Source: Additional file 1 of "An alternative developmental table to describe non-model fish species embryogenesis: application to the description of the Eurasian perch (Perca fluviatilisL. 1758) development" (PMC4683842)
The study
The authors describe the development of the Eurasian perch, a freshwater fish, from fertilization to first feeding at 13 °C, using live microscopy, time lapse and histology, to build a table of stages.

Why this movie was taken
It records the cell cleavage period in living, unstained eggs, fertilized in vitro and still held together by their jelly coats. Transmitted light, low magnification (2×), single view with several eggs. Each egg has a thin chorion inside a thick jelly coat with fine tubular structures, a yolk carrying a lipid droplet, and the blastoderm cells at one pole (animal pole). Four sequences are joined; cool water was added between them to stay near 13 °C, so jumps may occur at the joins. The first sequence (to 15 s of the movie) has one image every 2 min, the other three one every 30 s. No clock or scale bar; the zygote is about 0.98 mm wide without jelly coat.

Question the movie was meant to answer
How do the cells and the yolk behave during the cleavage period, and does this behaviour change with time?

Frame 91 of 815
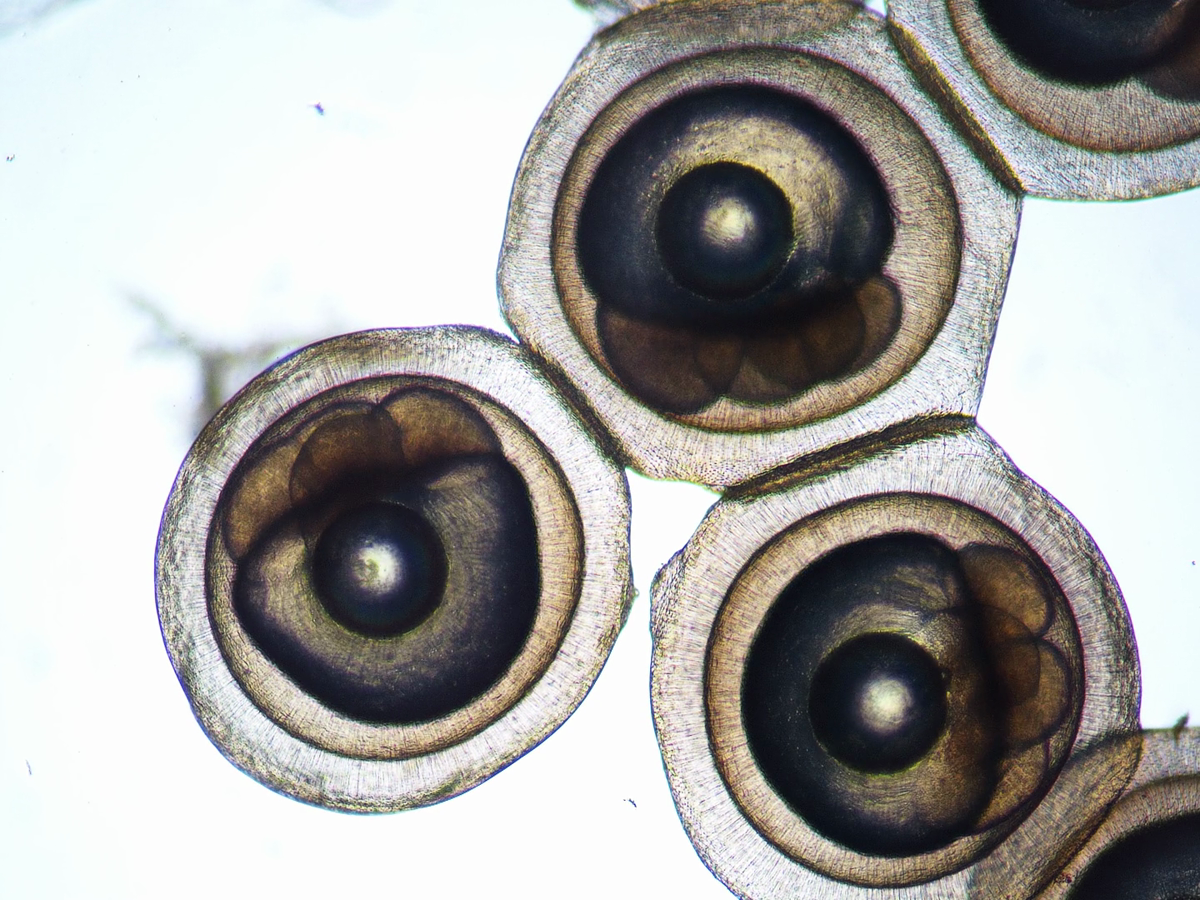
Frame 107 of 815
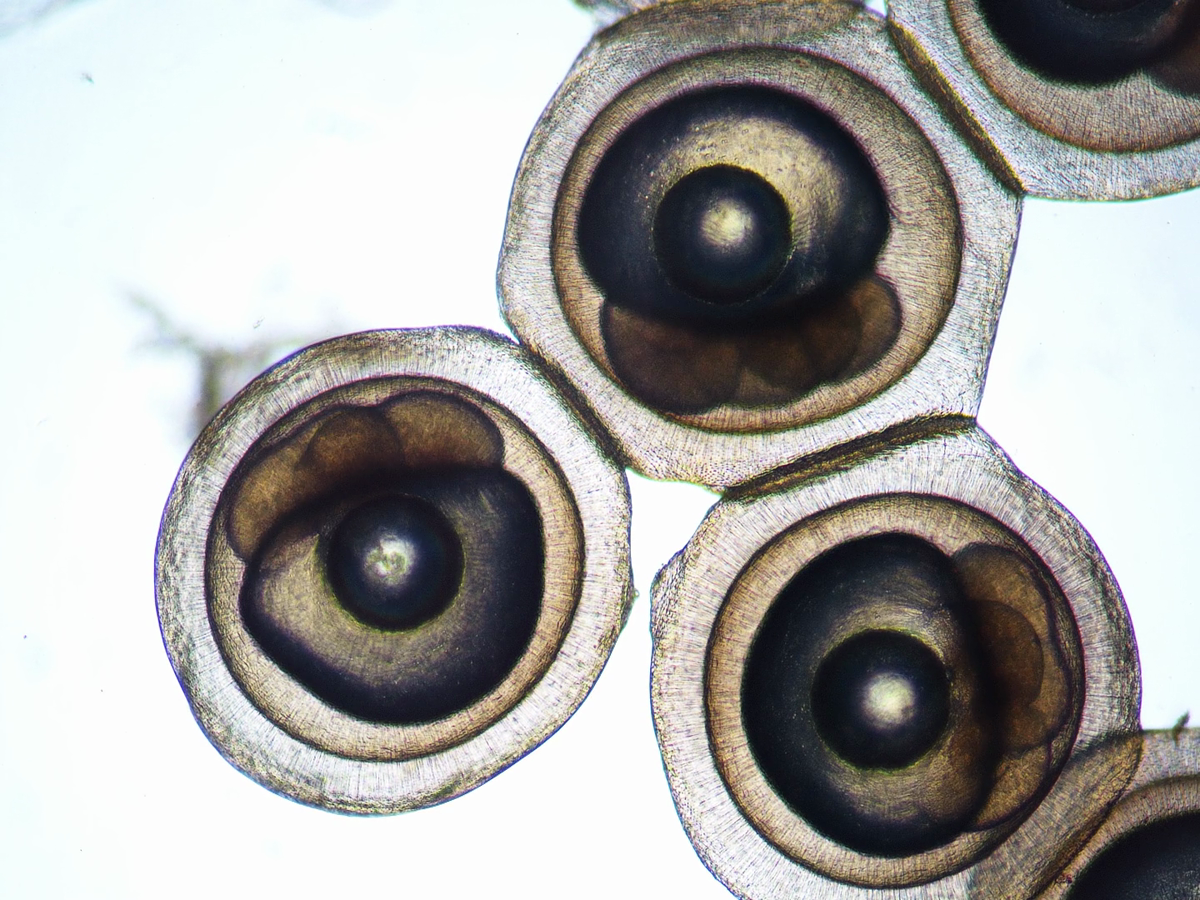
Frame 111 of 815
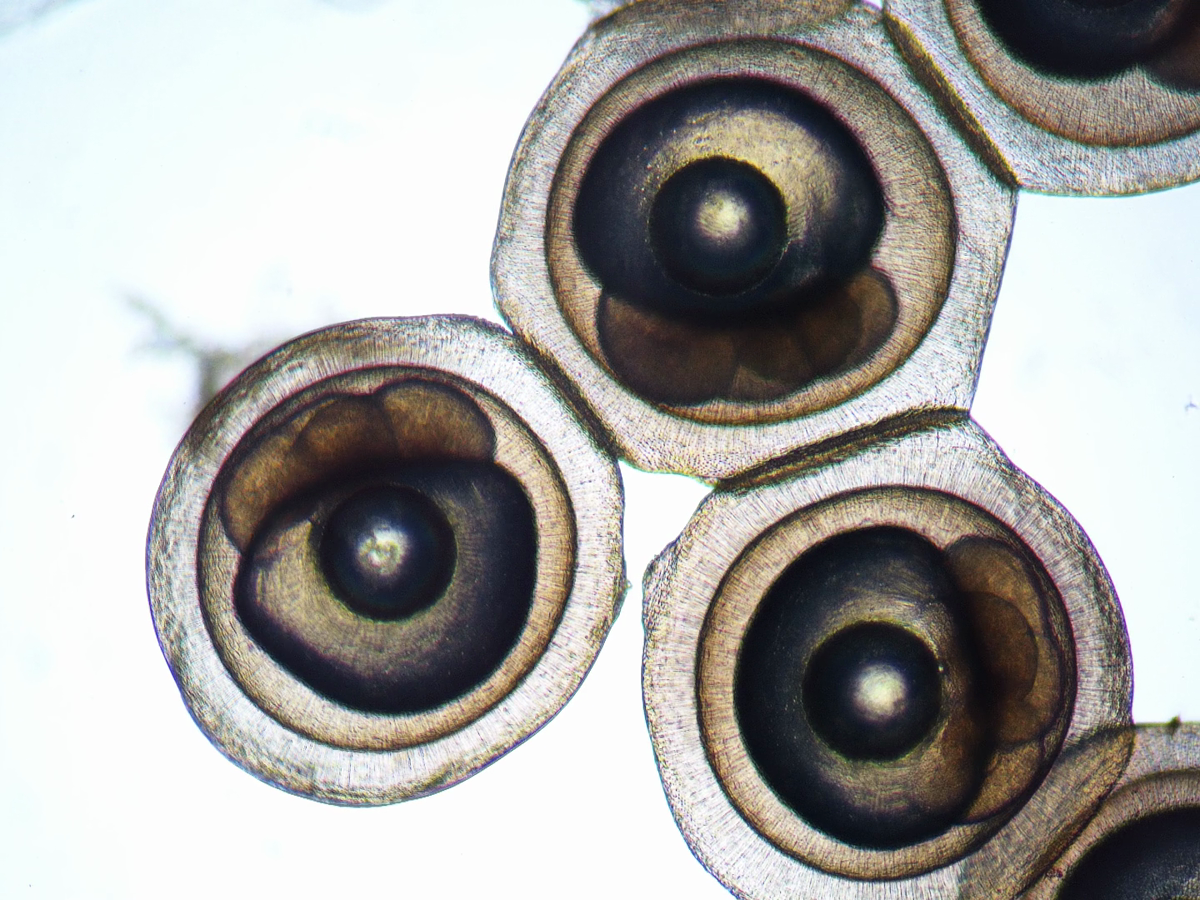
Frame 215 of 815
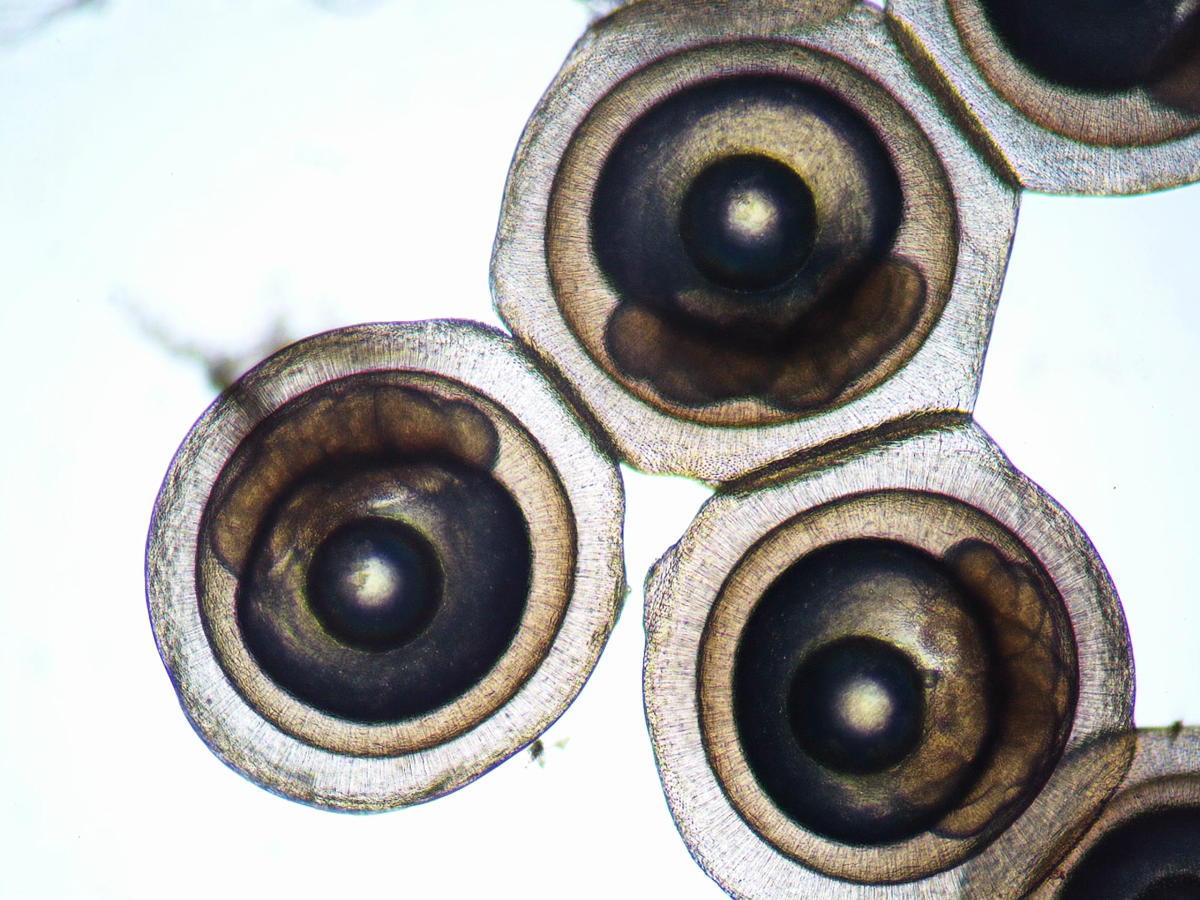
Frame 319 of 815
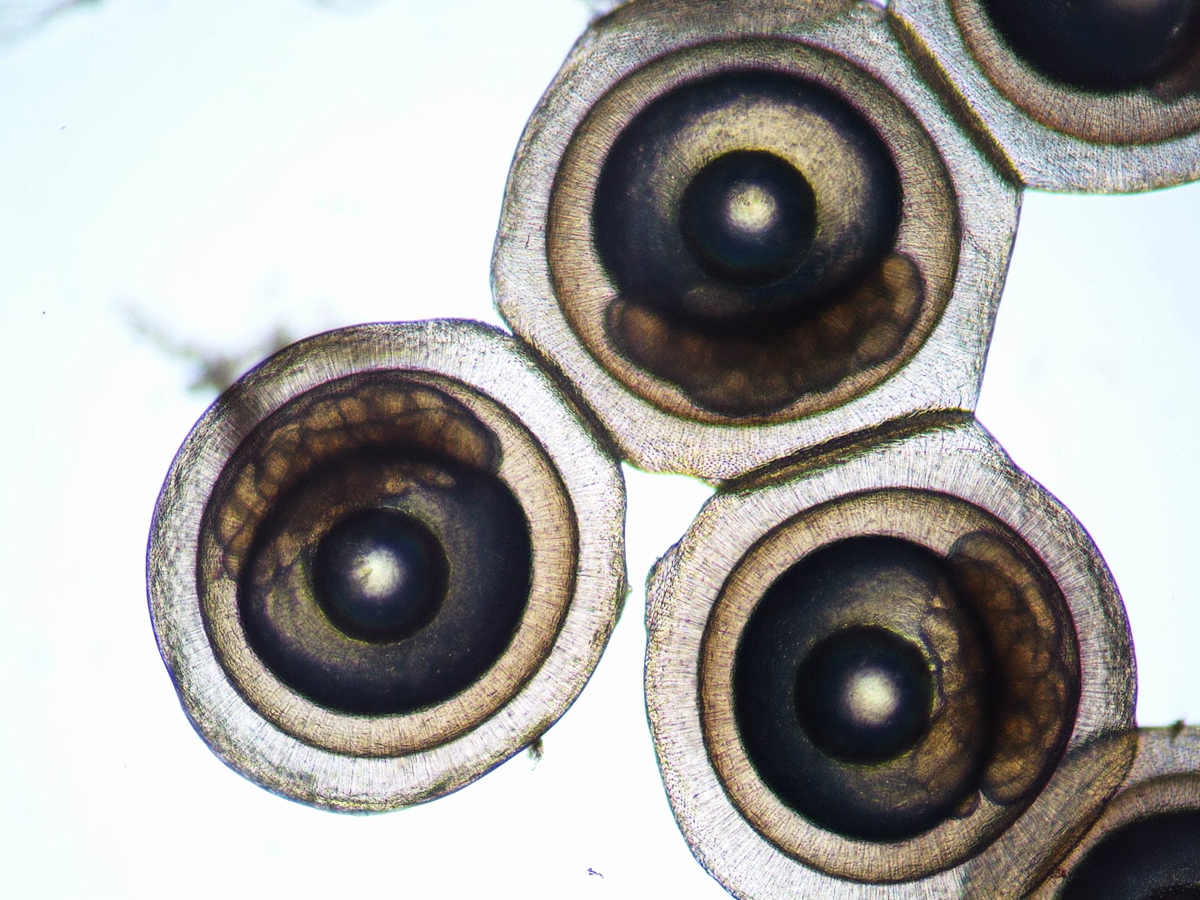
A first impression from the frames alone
The undivided yolk deforms once per cleavage cycle, out of phase with blastomere rounding. The left yolk becomes angular or pointed while the blastomeres lie flattened (near frames 107, 187-215, 256-280, 349-359). It rounds again as new furrows or lobes appear (near 233, 303-326). If both followed the same tension pulse, yolk and cells should tense together. The offset instead suggests a delayed or travelling cortical contraction, comparable to the cell-cycle-timed surface contraction waves known in other large eggs. The background does not explain the phase relation, and tilt alone is unlikely to repeat it every cycle. The cause is inference.

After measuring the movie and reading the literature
Perch egg yolk reshapes during early cell divisions
In three early perch embryos the undivided yolk changes shape by a few per cent again and again during the cell divisions, clearly once per division cycle and least round when the cells are flat in only one of the three; no consistent delay or travelling contraction was found, and the authors already reported that the yolk waves at each cleavage.

A perch egg divides only at one pole; the yolk below stays whole. The first reader saw the left yolk turn angular while cells lay flat and round up with new furrows, and proposed a delayed or travelling contraction of its surface. The decisive tests (3D imaging, myosin reporters, local inhibition) cannot be run on this movie. The tests that could be run do not support a delay.

What is seen: in 3 of 3 embryos the traced yolk edge departs from a circle by about 0.6 to 3.7 px on a 154-157 px radius in frames 111-361, against 0.05-0.07 px noise. Swings continue within segments, so joins are not the cause, and they shrink later.

Timing is only partly as described. The upper embryo's yolk is least round near furrow-contrast minima in 5 of 5 events, the right in 5 of 6, the left in 1 of 3: 11 of 14 against 6.0 by chance, with a window chosen afterwards. The left embryo, the reader's main case, has its largest deformation while cells are rounded, with rolling. The right is nearer two peaks per cycle. So a clear once-per-cycle pattern holds in 1 of 3.

A yolk that is round when the cells are round is in phase with them. In frames 111-361 all three embryos show this anticorrelation of furrowing and non-circularity, with extremes within 8 frames of zero but of mixed sign; over all segments only 5 of 12 do so. An independent cap-edge measure was noisy: negative at zero lag in 6 of 6 segments, with scattered best lags. Motion toward the cap was found in 10 of 24 flank-segments by curvature and 9 of 24 by radius, though phase plots had hinted at it. A wave outside the image plane remains possible.

The source paper already reports waving from the yolk to the animal pole during divisions, strong at first and lost with asynchrony, and its legend says so for each cleavage. Figures 3 and 12 show no yolk movement. Travelling cell-cycle waves are known in other large eggs, and zebrafish cytoplasm changes stiffness with the cycle. What is left is a rough phase measurement in three embryos.

I favour a shared cell-cycle tension or stiffness change (50%), over passive pull by the cap (25%), a delayed or travelling contraction (10%), tilt (10%) and imaging causes (5%). Mechanism is inferred throughout, and no other movie of the paper opened covers cleavage.

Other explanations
(a) Passive pull on the yolk by the cap margin as blastomeres spread and round, about 25%. For: strongest curvature at shoulders beside the margin. Against: the outline far from the cap also flattens repeatedly in U and R. Untested by perturbation. (b) Delayed or travelling yolk contraction (the reader's view), about 10%. For: authors write of waving 'coming from the yolk to the animal pole'; local phase ramps on some flanks; scattered lags leave an irregular delay possible. Against: direction index (0.99 on a synthetic wave) toward the cap in 10 of 24 flank-segments by curvature and 9 of 24 by radius; lag sign differs between embryos. Waves outside the image plane would be missed. (c) Tilt or rolling, about 10% as main cause. For: L's droplet offset moved from about (-24,15) px at frame 31 to (-2,-8) at 95 while its largest deformation grew; deformation relates to droplet speed in 35-109 in U (-0.49) and R (-0.66). Against: in 111-633 the relation is 0.01, -0.08, -0.12; droplet motion is only an indirect tilt measure. (d) Joins, focus, light, about 5%: oscillation continues inside segments.

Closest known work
Nearest: PMC4683842 (source, opened): same movie, yolk waving at each cleavage, declining with asynchrony; what is left is a rough phase measurement in three embryos and the absence of a consistent direction or lag. PMC5636809 (opened, passages): travelling cdk1-guided contraction band in starfish oocytes by curvature kymograph, citing cell-cycle surface waves in axolotl, Xenopus and newt eggs (cited works not opened); same kind of phenomenon, but a different cell and a demonstrated travelling band. PMC12916326 (opened, passages): zebrafish cytoplasm stiffens in interphase and fluidizes in M-phase; same yolk-anchored geometry, but furrows rather than yolk outline. PMC8982894 (abstract in search only): periodic cortical waves in mouse blastomeres; different process.

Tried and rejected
Full-silhouette trace jumped to the chorion; replaced by free-arc trace. Yolk width, radius and sector area gave no consistent cycle phase. Fixed 76-frame phase fits explained only 20-48% of variance and their apparent motion toward the cap failed the direction test. Cap-edge scalloping trace failed in runs of frames. Searches found no open paper measuring teleost yolk-outline phase; absence from these searches is not proof of absence.

